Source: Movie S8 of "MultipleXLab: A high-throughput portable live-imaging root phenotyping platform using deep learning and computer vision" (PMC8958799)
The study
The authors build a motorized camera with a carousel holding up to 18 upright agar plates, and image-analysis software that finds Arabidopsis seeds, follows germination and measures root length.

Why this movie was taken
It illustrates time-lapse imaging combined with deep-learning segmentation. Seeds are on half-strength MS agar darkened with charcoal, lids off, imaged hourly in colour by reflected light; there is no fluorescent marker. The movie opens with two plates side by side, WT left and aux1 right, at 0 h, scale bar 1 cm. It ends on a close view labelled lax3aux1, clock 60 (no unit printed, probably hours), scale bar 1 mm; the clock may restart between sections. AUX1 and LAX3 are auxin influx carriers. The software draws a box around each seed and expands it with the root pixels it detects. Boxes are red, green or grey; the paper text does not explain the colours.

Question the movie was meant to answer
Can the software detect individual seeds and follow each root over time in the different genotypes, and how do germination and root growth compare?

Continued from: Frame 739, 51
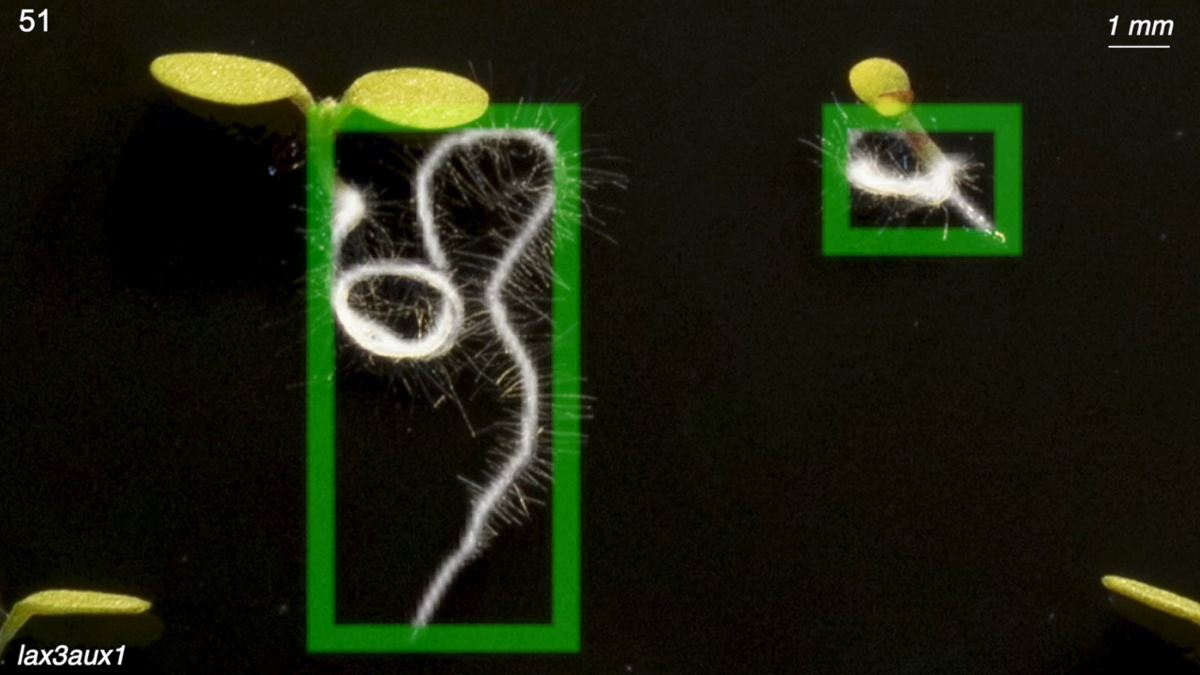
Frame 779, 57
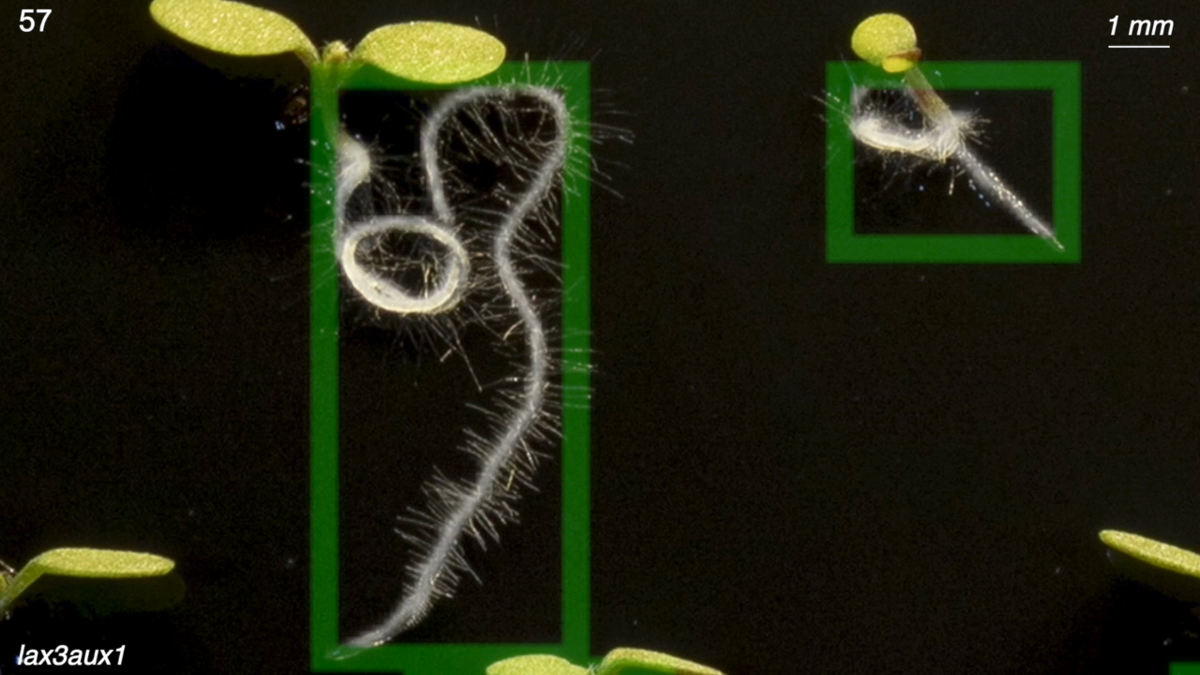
The lax3aux1 roots keep elongating without turning toward gravity. The first root slants about 30–35° off vertical until about 53 h, then flattens steadily until the last millimetre of its young tip runs 60–65° off by 57 h, and the very end nearer 70°. A normal gravity response would probably have begun correcting that slant, so the auxin asymmetry at the tip seems too weak to override circling or agar friction, and residual gravity steering is a weak explanation for either root's escape from its coil. The neighbour's root holds a straight course about 45° off vertical throughout, as if its tip neither senses a need to bend nor meets anything that bends it.

The first root adds about 2 mm (near 0.3 mm/h, slower than before) and the neighbour's about 1.3 mm, so cell expansion continues. Long hairs fill in over the segment that was smooth at 51 h, while the newest end stays bare.

A small knob becomes clearer between the first seedling's cotyledons, probably the first leaf primordia.

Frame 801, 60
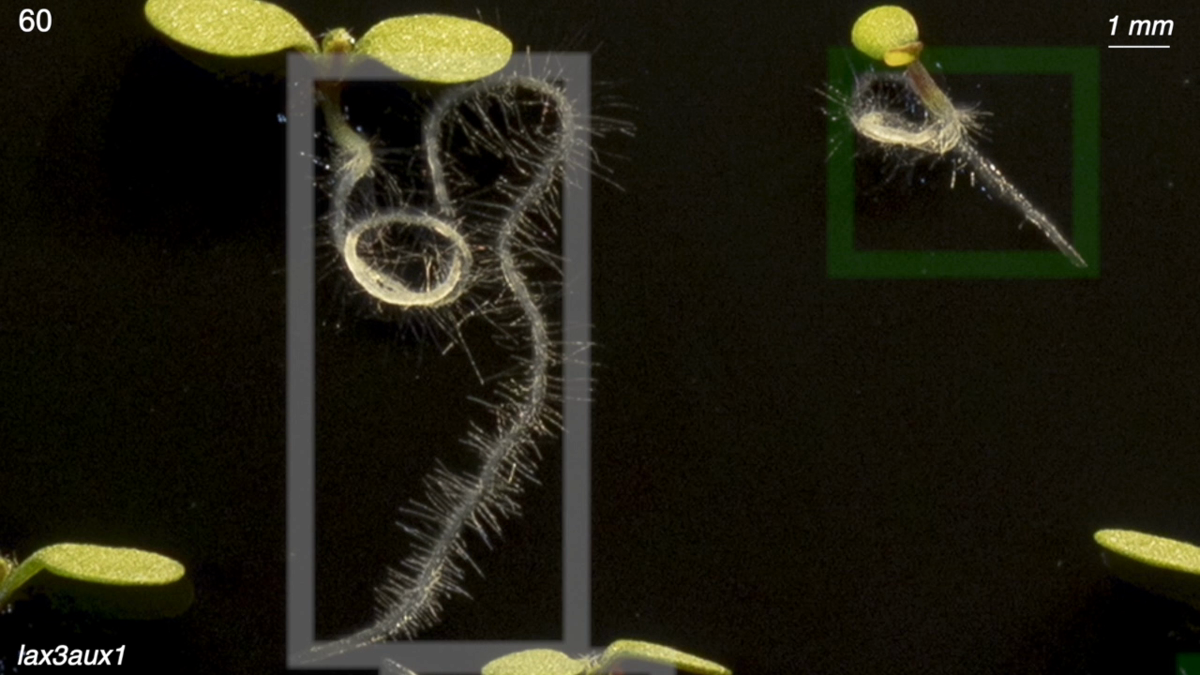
Both lax3aux1 roots are still growing, but more slowly, and neither is turning toward gravity. The first root's young end runs about 70–75° off vertical, nearly sideways and only slightly flatter than at 57 h, so most of the bend was already complete. The auxin difference across its tip probably stays too weak to oppose circling or agar friction. The neighbour's root holds close to its 45° course.

The first root adds roughly 0.7 mm and the neighbour's about 0.5 mm, both less than their earlier pace, although the first tip is partly hidden by its box. New hairs fill in behind the first tip, while a hair-free end well over 1 mm long remains, so the start of the hair zone advances about as fast as the tip. The dimming of the older roots is not tissue loss: the drawn layer marking detected roots fades along with the boxes, leaving the tissue itself in view.

The first seedling's cotyledons lengthen slightly and the probable leaf primordia between them look larger, so the shoot keeps developing.

The first box changes class around 60 h, where it meets the box of the seedling below, which marks tracking overlap rather than a change in the root.

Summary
Water uptake and wall loosening let the embryonic axis push through the endosperm. The root meristem then probably supplies cells that elongate, while AUX1 normally helps return auxin from the tip to drive gravity bending. In the paired plates, about 40 WT and 30 aux1 seeds of 56 were classed as germinated by 14 h, and 54 and 55 by 42 h. By 70 h the longest roots spanned about 16–17 mm in WT and 12–13 mm in aux1, and most in both genotypes descended. In lax3aux1, radicles emerged from about 9 h, but many roots later looped, climbed or ran sideways. The close view follows two seedlings of that same plate. One opened its coat at about 10 h and showed its radicle by 11 h; its neighbour followed by 17 h on the clock, which skips time at 14 h. Both roots coiled by 31 h and escaped by about 32 h and 49 h, then grew obliquely to 60 h. Hypocotyls mostly rose and cotyledons enlarged, so elongation continued while root steering was poor.

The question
Partly. The software finds individual seeds and usually registers germination (0–42 h paired plates; 13 h lax3aux1), but it wavers over ambiguous seeds (first hours in WT; close view, 2–7 h). Tracking weakens when roots overlap or boxes meet (70 h; 60 h), and a coiled root's box says little about its length (31 h). The growth comparison is weak because the WT plate shown is, in the companion movie, the control for a developmental mutant group. The auxin group's own WT had only about 3 of 62 seeds classed as germinated at 14 h and 52 at 42 h, with longest roots near 12 mm at 70 h. Against that control aux1 is not delayed and its longest roots are not shorter, although the movies do not say which WT was grown with aux1. Lax3aux1 germination was slower to complete than aux1 on its plate, at most 32 of 40 by 60, and its roots were clearly disoriented. One plate per genotype, the clock gap and no lax3 single mutant prevent firm genotype comparisons.

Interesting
Most aux1 roots descended, although known strong aux1 mutants are severely agravitropic (PMC3475149). This could mean a weak allele, guidance by the agar surface or light, or a labelling problem. I am confident of the descent, not its cause. Genotyping the plants and rotating plates by 90° in darkness would test it.

The two close-view lax3aux1 roots coiled in opposite directions, and the first reversed its turning after escaping. A fixed twist is therefore unlikely. Tip circling and agar friction with weak gravity correction are plausible, with moderate confidence; in nitrate-starved roots on horizontal plates, losing AUX1 instead suppresses coiling (PMC7288464), so conditions matter. Varying agar stiffness, nitrate and plate tilt, and imaging an auxin reporter at the tip, would separate these.

Long hairs grew on lax3aux1 roots, with the youngest end bare. Hair initiation clearly does not require AUX1 or LAX3; diffusion or other carriers could supply enough auxin, which is a guess. Hair length measurements against WT and both single mutants, with or without an influx inhibitor, would test this.

